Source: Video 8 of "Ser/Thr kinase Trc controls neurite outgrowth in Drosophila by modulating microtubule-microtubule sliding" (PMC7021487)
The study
The authors use Drosophila S2 cells and cultured neurons to ask how microtubule sliding (transport of microtubules along each other) is regulated, testing the kinesin-6 Pavarotti, the kinase Tricornered and 14-3-3 proteins.

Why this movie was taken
It is a sliding assay in non-dividing S2 cells combining changes in Pavarotti and 14-3-3 levels. Cells express tdEOS-tagged alpha-tubulin 84b; 405 nm light restricted to a small circle for about 5 s converts tubulin in one region, and the converted signal (shown in grey) is followed. Cells were plated in cytochalasin D and a low dose of taxol. Four panels, left to right, as labelled: Ctrl (control); 14-3-3 RNAi (dsRNA against the beta and zeta-type isoforms); Pav OE (Pavarotti overexpression); 14-3-3 RNAi PavOE (both). Spinning-disk confocal, one image per minute; the printed clock runs from 0 to 16 min. The file has more frames than time points, so some are probably repeated or interpolated. Scale bar 10 µm.

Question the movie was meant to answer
How does the photoconverted microtubule signal change over time relative to the initial zone, and does this differ between the four conditions?

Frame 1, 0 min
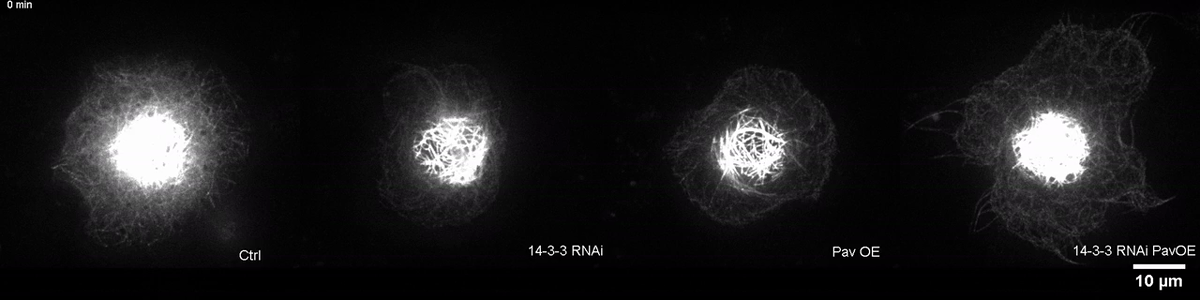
Each interphase S2 cell carries a dense microtubule array that motors can rearrange. In earlier work, kinesin-1 slides one microtubule along another, helping to push out processes, while the kinesin-6 Pavarotti, best known for bundling antiparallel microtubules in cytokinesis, restrains this sliding. Tricornered can phosphorylate Pavarotti, and phosphorylation-dependent binding by 14-3-3 could control how much of it engages microtubules. The experiment asks whether excess Pavarotti acts as a brake, and whether that depends on 14-3-3. Cytochalasin D removes actin's constraint on the cell edge, and low taxol damps polymer turnover, so marked filaments leaving the zone should mostly report transport.

At time zero marked polymer has barely left the converted region: it sits in a compact central patch about 12–15 µm across in three cells and nearer 17 µm in the control. Separate, curved, crossing filaments are resolved in the 14-3-3 RNAi and Pav OE patches, showing that the mark is in polymer; the control and double-treatment patches are saturated, though filament ends protrude from the latter's rim. A halo falls off steadily around the control patch, probably soluble converted tubulin already diffusing away. The faint network outside is probably low-level converted tubulin or unconverted background, so it is the baseline, not evidence of sliding. The double-treated cell already has thin peripheral processes. Because starting brightness differs, each cell must be judged against its own initial zone.

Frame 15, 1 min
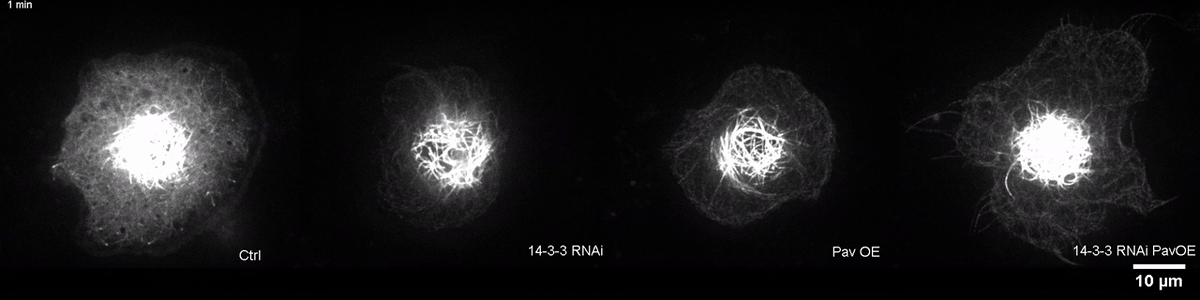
Two kinds of tubulin movement separate in this first minute. In the control cell, unpolymerised converted tubulin has probably diffused through the cytoplasm: the graded halo around the zone flattens into a haze reaching the thin cell margin, with dark gaps where organelles likely exclude it, and the outer cytoplasm brightens by about half. Dimers can cross a cell this size in tens of seconds, so this is not sliding. Short bright segments near its edge may be growing microtubule ends incorporating marked dimers, which low taxol need not abolish.

Polymer moves less. Filaments now project more clearly from the control patch, partly because the halo right at its rim has thinned. In the double-treated cell, a long curved microtubule now bows out beside the zone, consistent with motor-driven transport and buckling. Filaments in the 14-3-3 RNAi and Pav OE cells mostly rearrange within their zones. One minute is too short to rank the conditions.

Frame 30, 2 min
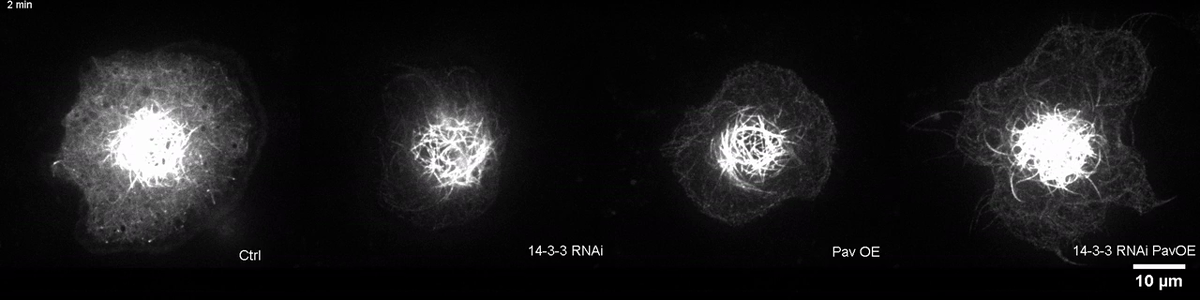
Motors are now moving whole microtubules out of the marked zone in the double-treated cell. Within this minute, bright curved filaments and loops have emerged around most of its rim, several reaching a few micrometres into territory that held only faint filaments, and the long arc noted earlier has shifted and been joined by others. These filaments stay bright along their length, whereas polymer newly grown from diluted converted dimers should be dimmer, so transport explains them better than growth. Their tight bends suggest motors pushing against drag or crosslinks, probably kinesin-1. Excess Pavarotti is evidently not stopping movement in this 14-3-3-depleted cell.

The control also loosens: more filaments project radially from its patch, while the soluble haze around them stays about as bright as it was a minute ago. The 14-3-3 RNAi and Pav OE microtubules reshuffle, but their zones barely expand, and the Pav OE array keeps its compact, ring-like outline. That fits braking by Pavarotti, though with one cell each over two minutes it remains tentative.

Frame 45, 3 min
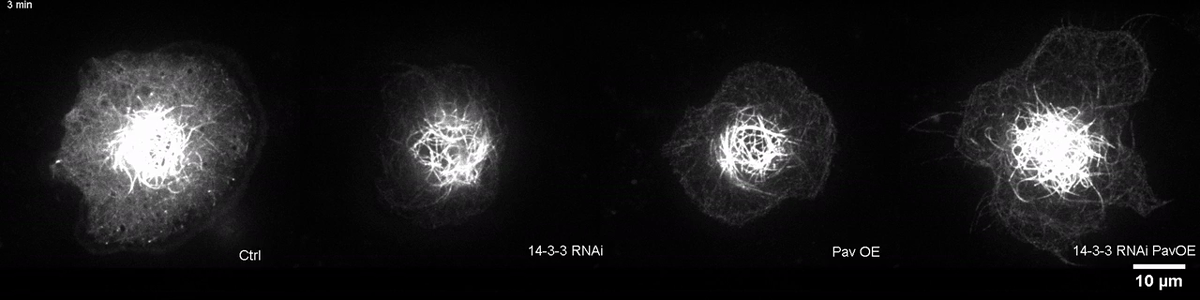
Motors keep pulling the marked array apart in the double-treated cell. Its solid patch is opening into separate crossing filaments with dark gaps between them, while more filaments fan out around the rim, some straighter and more radial than the earlier loops. The long arcs at the lower edge have changed position and curvature rather than simply lengthening, which supports transport and bending over polymer growth. Some of the clearing inside the patch could be bleaching or a slight focus shift, but neither would carry filaments outward. The faint peripheral network also rearranges, so movement is probably not confined to marked microtubules.

In the control, several more curved filaments extend from the patch, a slower spread than in the double-treated cell. The 14-3-3 RNAi array shuffles around a central gap, and the Pav OE ring shifts only slightly; neither zone clearly expands. So far, high Pavarotti coincides with restraint only in the cell not given 14-3-3 dsRNA.

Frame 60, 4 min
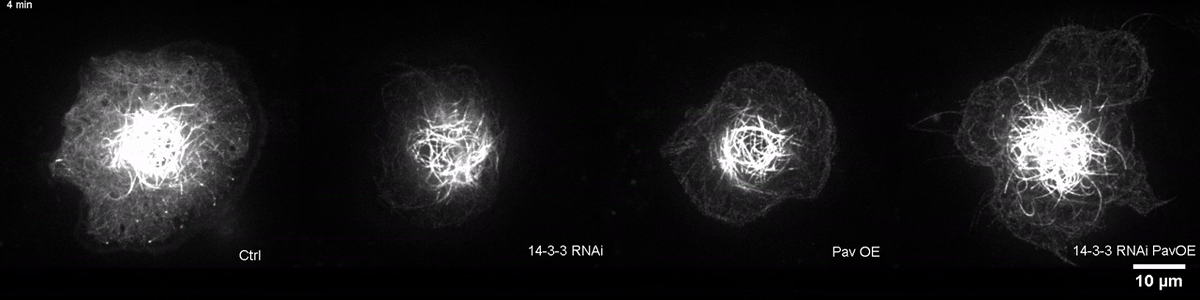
Motors keep carrying whole microtubules outward in the double-treated cell. A long bright filament now sweeps from the flank of the zone into cytoplasm that held only shorter ends a minute ago. Below the zone, the broad arc has been replaced by a tight hairpin reaching a few micrometres farther. If this is the same microtubule, it was pushed along its length while part of it was held back, as expected if motors work against crosslinks or drag; one-minute sampling makes that identity uncertain. The interior continues to open into separate filaments as its margin frays.

In the control, the soluble haze holds steady while fine filaments stand out across the cytoplasm, possibly because some converted dimers are entering polymer outside the zone. That faint network therefore should not count as sliding, unlike the bright curved filaments still working out of the patch. The 14-3-3 RNAi array rearranges around its gap, with a few filaments now projecting below it but little net spread, and the Pav OE ring barely changes, still consistent with restraint.

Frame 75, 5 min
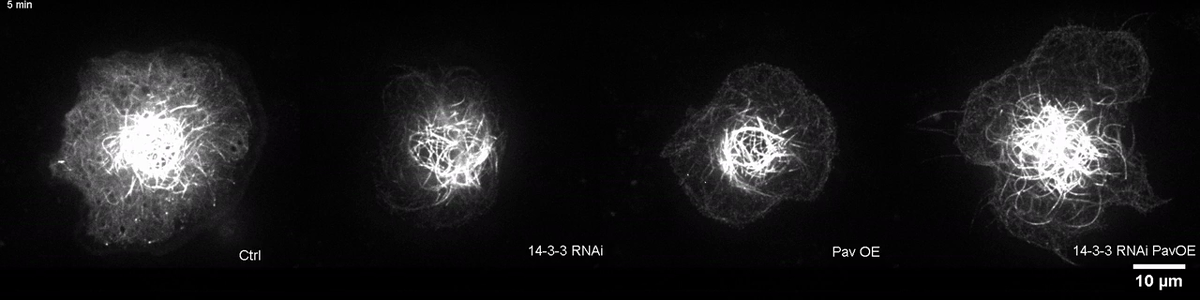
Motors are now spreading marked microtubules through the lower cytoplasm of the double-treated cell. The hairpin there has gone, and broad arcs lie in its place, one sweeping parallel to the zone's edge several micrometres out. Microtubules are stiff, so a tight bend may spring open once a crosslink or motor lets go; alternatively, these are different filaments that moved in. On the flank, the long filament has shifted and others have bowed out beside it, while the patch interior opens into more crossing loops. Dimmer filaments beyond the zone also change shape, strengthening the case that the whole network is moving, not just its marked part.

The control keeps releasing filaments more gradually: several extend farther toward the cell margin through a nearly unchanged haze. The 14-3-3 RNAi filaments mostly reorient, but some now lie beyond the original rim, including a bright arc above it and a curved group below, so slow export has probably begun. The Pav OE ring is almost unchanged, so its restraint persists.

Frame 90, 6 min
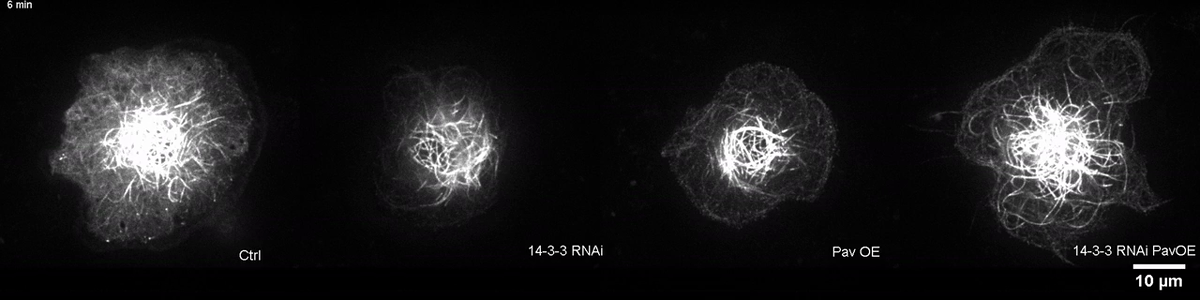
Motors in the control cell are visibly reworking the whole rim of its marked array. A wide microtubule loop on one flank is gone, leaving a tighter, pointed cluster of bends. A bright rod near the opposite shoulder lies farther out, if it is the same filament and allowing for a slight shift of the whole cell, and the crossing filaments along the lower edge have given way to separate projecting ends and a hook. Bright segments changing place and curvature within a minute point to transport more than growth. The haze around them has not changed appreciably, so these filaments do not stand out merely because soluble tubulin has cleared.

In the double-treated cell, long filaments extend farther from the flank and broad arcs have shifted through the lower cytoplasm. Fainter curved filaments also stand out in the upper lobe, either transported there or newly polymerised.

The 14-3-3 RNAi microtubules curl more clearly around their gap, with a few still extended beyond the rim. The Pav OE ring barely moves, so its array remains the most restrained.

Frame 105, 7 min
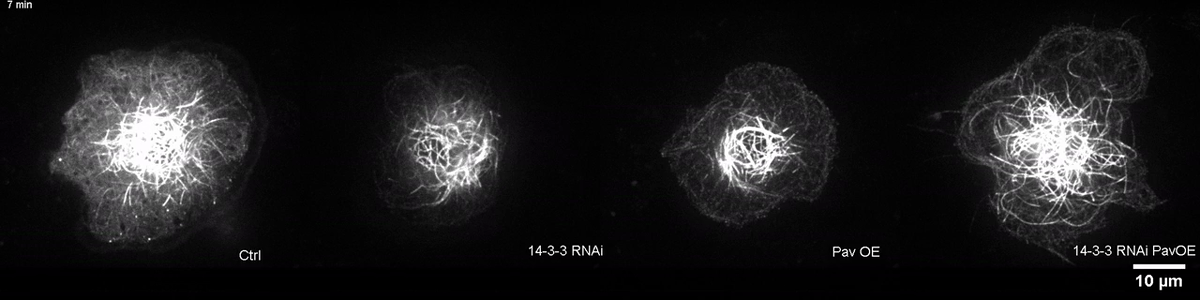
Motors rearrange much of the marked array of the double-treated cell within this minute. The short, straight ends along its upper rim give way to curved filaments. On one flank, angular bends are replaced by a narrow loop reaching farther out, while on the opposite side a bright filament extends beyond the old edge. Below, a broad arc persists with only modest changes in its curve, so not every filament is moving at the same rate, and the saturated core opens further. Filaments in this cell have already advanced a few micrometres in single minutes, so most cannot be traced individually between images, and the total rearrangement is probably underestimated.

In the control, the soluble haze is steady and bright rods lie outside the lower rim, some seemingly separated from the patch, as expected of transported filaments. The 14-3-3 RNAi array mostly reshuffles, with a few ends lying slightly farther out. The Pav OE ring keeps its outline, with only small internal shifts, so its restraint continues.

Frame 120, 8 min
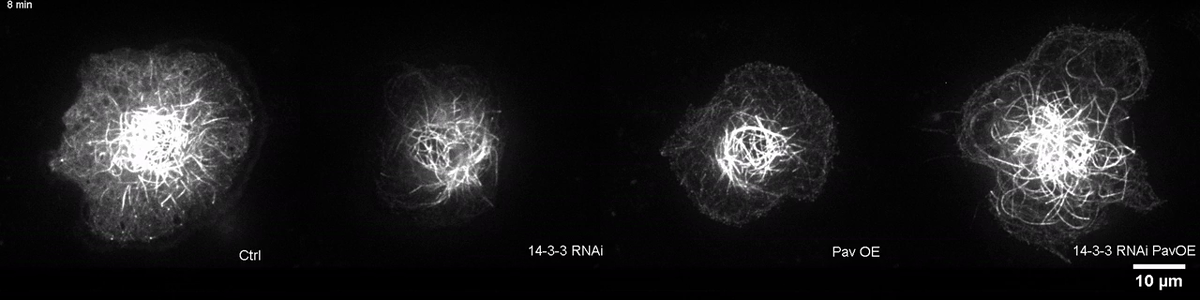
Motors in the double-treated cell are bending and carrying marked microtubules into more of the cytoplasm. On one flank, angular crossing filaments give way to a rounded loop. Above the zone, bright curved filaments reach into the upper lobe. Below it the broad arc is still there, but a deep hook now bends down beside it and shorter hooks appear near the cell edge. This bending probably reflects motors pushing filaments held by crosslinks or drag. If Pavarotti brakes sliding, its excess is not effective here, which fits a need for 14-3-3 but cannot prove it from one cell.

In the control, the rim reshuffles again and more bright rods lie around it. The 14-3-3 RNAi filaments reorient, some reaching slightly farther below. The initial zone occupied only about a fifth of this cell's visible network, much as in the Pav OE cell, so neither array is confined simply because the cell is full. The Pav OE ring shifts only slightly although ample networked cytoplasm surrounds it, which makes its restraint more convincing.

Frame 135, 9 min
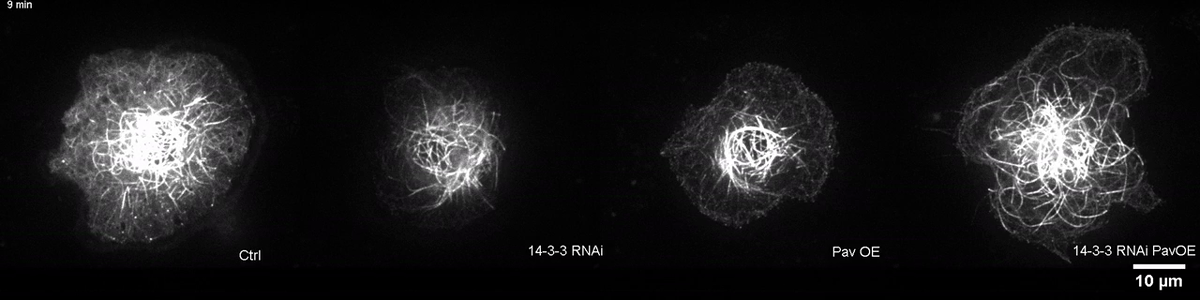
Motors have curled many of the double-treated cell's microtubules into loops over this minute. Above the zone, straighter projecting ends give way to rounded arcs. Below it, a loop about 4 µm across appears on one side and a small coil at the edge of the core, while a deep arc and a pair of crossing filaments keep nearly the same places. A filament driven along its length whose leading end snags will curl like this, so the change supports transport against local attachments rather than growth, which would not re-bend whole bright filaments so quickly. A dense core persists, so export is still partial.

In the control, the patch frays further into separate rods and short bends, while small bright spots dot the outer cytoplasm. The spots could be short fragments, growing ends or microtubules seen end-on, so I would not count them as sliding.

The 14-3-3 RNAi filaments reorient, with several fanning just beyond the lower rim, so movement there continues. The Pav OE ring and its short tail of filaments nearly keep their positions, so restraint holds in this cell for a ninth minute.

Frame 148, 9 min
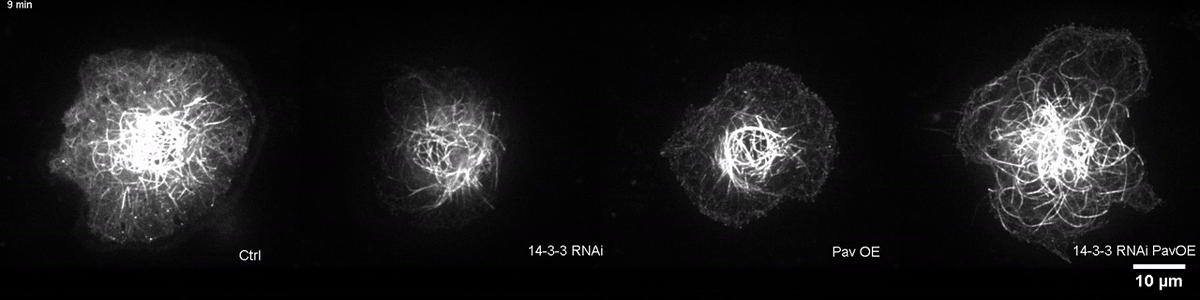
No new biological time has passed: the clock still reads 9 min, and every filament in all four cells, including the loops in the double-treated cell, keeps its position and curvature. This is the same time point shown again, so the stillness does not mean that the motors have paused. In the double-treated cell, bright microtubules were re-bending across most of the array from one minute to the next, and an abrupt halt in all the cells at once would be implausible.

The repeat also matters for judging the Pav OE cell. Its ring counts as restrained only because it stayed nearly fixed across successive clock minutes while microtubules in the other cells moved; its lack of change here adds nothing to that evidence.

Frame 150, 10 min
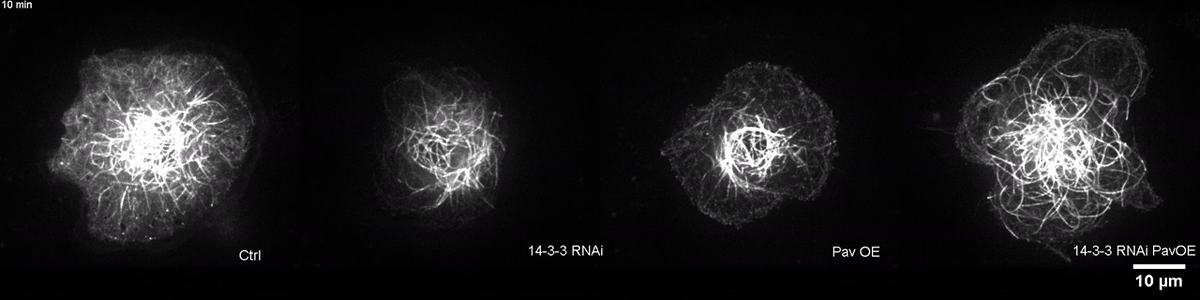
Motors in the double-treated cell are moving some microtubules while close neighbours stay put. A hooked filament near the upper flank, a small loop on the opposite side and a free end below it nearly keep their positions. Meanwhile a curved filament appears toward the upper lobe, a long one now sweeps from the core across the lower flank, and the end of a lower arc swings upward. Such selectivity rules out whole-cell drift and fits local differences in motor engagement or attachment.

In the control, more curved filaments fan from the patch, continuing its gradual dispersal. The 14-3-3 RNAi microtubules keep their fan below the rim, while a filament near the upper rim bends into a small ring, so reorientation and slow outward spread go on together. The Pav OE ring persists, with only modest changes in its flanking filaments. A faint straight filament now lies near one margin of that cell; it could be exported polymer or new growth, so export is still small but not clearly zero.

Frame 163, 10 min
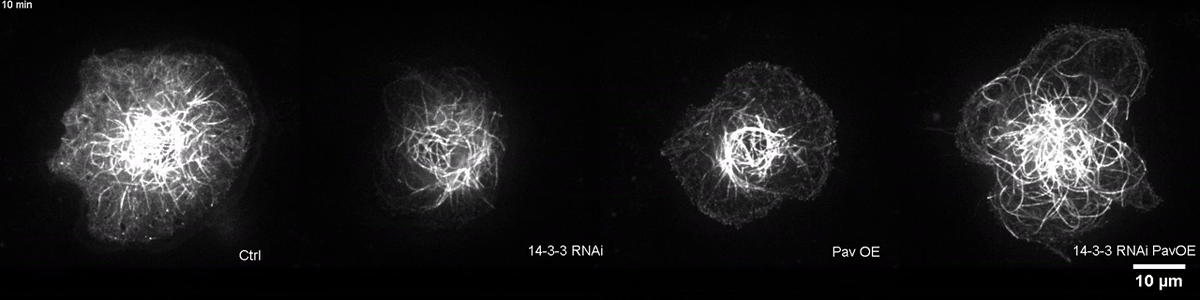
The cells have not advanced in biological time: the clock still reads 10 min, and every microtubule in all four keeps its position and curvature, so this is the same time point shown again. The stillness says nothing about motor activity, and it adds no evidence for restraint in the Pav OE cell.

The held image does show how far marked tubulin has reached in the control cell. Bright, thick filaments curve out from the patch across its flank, while thinner, dimmer ones run almost to the cell margin, where one ends in a bright spot. The bright ones are probably transported polymer. The dim ones could instead be microtubules grown from diluted converted dimers, so the outermost signal should not be taken as the limit of sliding in this cell.

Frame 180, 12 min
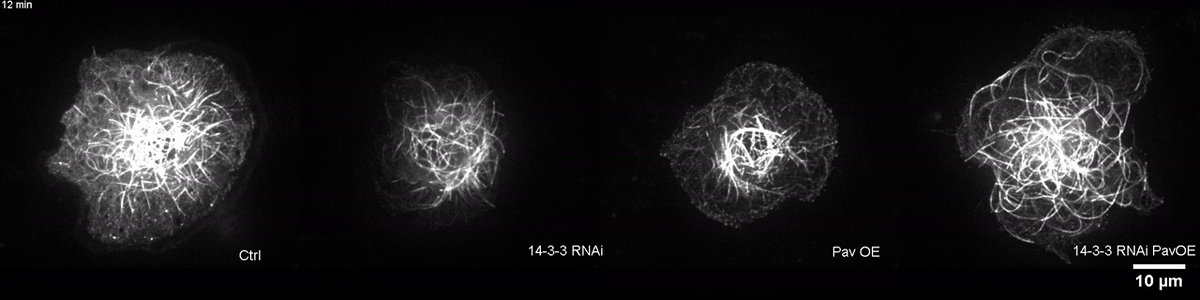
Motors have now delivered marked microtubules to the edge of the double-treated cell, where the boundary begins to shape them. Along one flank, short hooked filaments give way over two minutes to a long bright arc that follows the margin, as expected when a stiff filament pushed outward meets the cortex and is deflected. In the upper lobe, a smoothly curved filament first becomes wavy and then folds into a hairpin. This progressive bending, if it is one filament, fits continued pushing against a snag. Below the zone, loops crowd toward the margin, while the core opens further but remains dense.

In the control, curved filaments spread farther into the outer cytoplasm, especially above the patch. The 14-3-3 RNAi microtubules keep curling, and their dense rim loosens modestly. The Pav OE array remains centred on its ring, but filaments project more on one flank and from its lower tail, and a straight filament runs out to the margin, brightest in its outer part. That filament may have grown or been transported; either way, Pavarotti excess appears to limit export without immobilising every microtubule.

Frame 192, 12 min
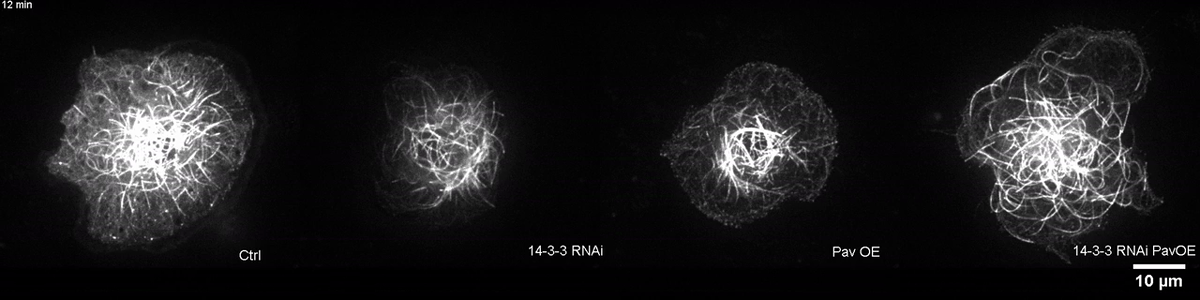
The microtubules have not advanced: the clock still reads 12 min, and filaments in all four cells keep their positions and curvature, so this is the same time point. The stillness says nothing about motor activity and adds no evidence for restraint in the Pav OE cell.

The held image does show how the control cell's microtubules are arranged after 12 min. Beside its dense core, several filaments bend into a closed-looking group of loops, as expected if motors drive them against local attachments; bending is therefore not peculiar to the double-treated cell. Farther out, a short bright rod lies near the cell margin with only a faint trail back toward the core. It is probably a transported microtubule, although a filament dipping out of the focal plane could also look cut off. The saturated part of the core is only about half the area it was at the start, through export, bleaching or both. Because what remains is still saturated, the movie cannot say what share of marked polymer has left.

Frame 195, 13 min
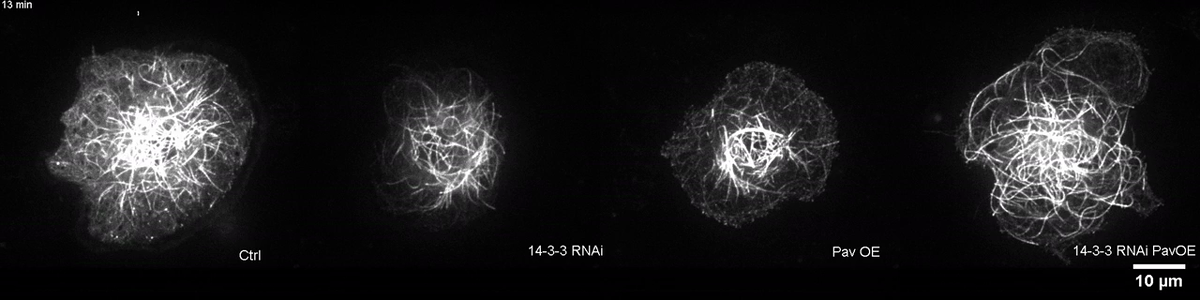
Motors in the double-treated cell keep feeding microtubules along the cell edge. The bright arc on the upper flank now follows the margin several micrometres farther. If this is the same filament, it is being driven lengthwise and steered by the cortex, although added polymer at its end could contribute. On the opposite shoulder, a sharply bent filament gives way to a broad, smooth arc, as if a snag had released and the stiff polymer sprang outward. Small coils below the core are replaced by straighter crossing filaments. A free end above the core and a small loop beside it hardly move, again arguing for local motor engagement or attachment rather than drift.

The control reshuffles around its core, and the 14-3-3 RNAi microtubules curl while spreading only slowly beyond their original rim. The Pav OE ring persists, slightly flattened, with its flanking filaments still projecting, while a short bright rod appears near the margin; it is possibly an exported fragment, so restraint there looks strong but incomplete.

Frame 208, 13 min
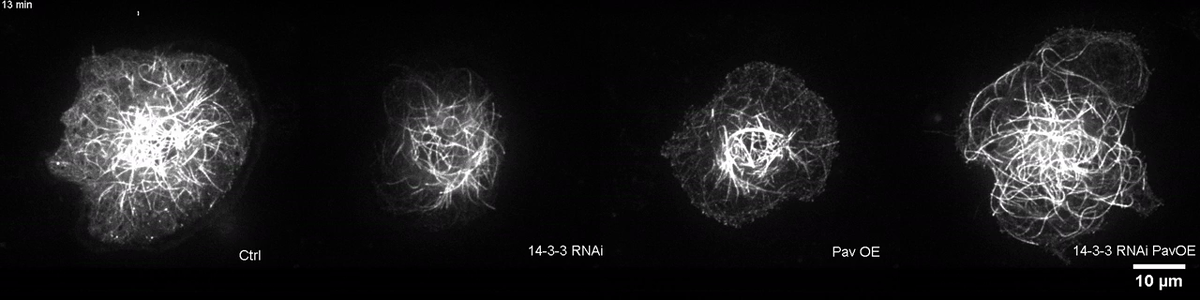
The microtubules have not advanced in biological time: the clock still reads 13 min and filaments in all four cells keep their positions and curvature, so this is the same time point. It tells us nothing about motor activity and adds no evidence for restraint in the Pav OE cell.

The held image does help with the 14-3-3 RNAi cell. One of its microtubules appears curled into a ring only about 3–4 µm across, and others arc along the outer flank. Thermal motion cannot bend such stiff polymers so tightly, so motors probably bent them, although crosslinks could now be holding the bend. On that flank almost no fainter network is visible beyond the marked filaments, so they may already be at the cell edge, and room is short there. Above and below the array several micrometres of fainter network remain, so lack of room cannot explain slow spread in those directions.

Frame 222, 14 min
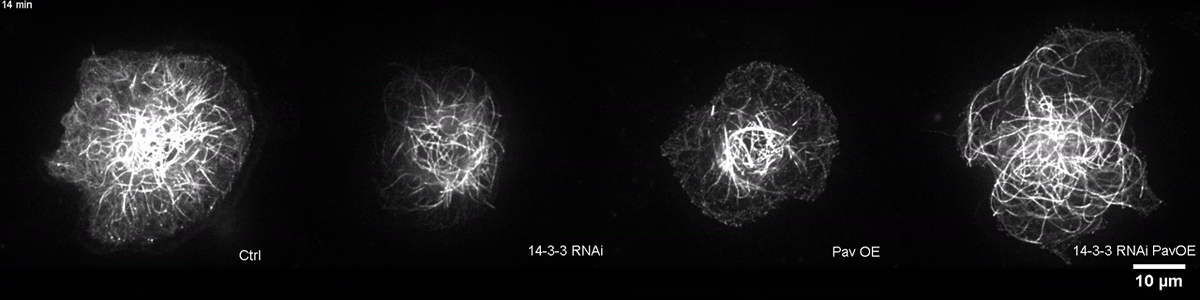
Motors in the double-treated cell rework the interior of the array while the arc along the upper flank stays in place. Inside that margin, a long wavy filament bordering the upper lobe gives way to a shorter, straighter one with a free end, and a tight coil appears above the core. Long, gently curved microtubules now cross the core, while broad arcs replace many of the bends below it. Stiff filaments probably straighten where they are released and coil where they snag. The steady marginal arc need not be stationary: a uniformly marked microtubule sliding along its own path would look unchanged.

In the Pav OE cell, the ring and the short rod near the margin keep their positions, but a second short rod appears on the opposite shoulder and filaments of the lower tail bow out into a loop. Some marked polymer is therefore still escaping the ring.

The 14-3-3 RNAi array loosens, with curved filaments more distinct around its periphery, and the control continues its gradual reshuffling around a still-dense core.

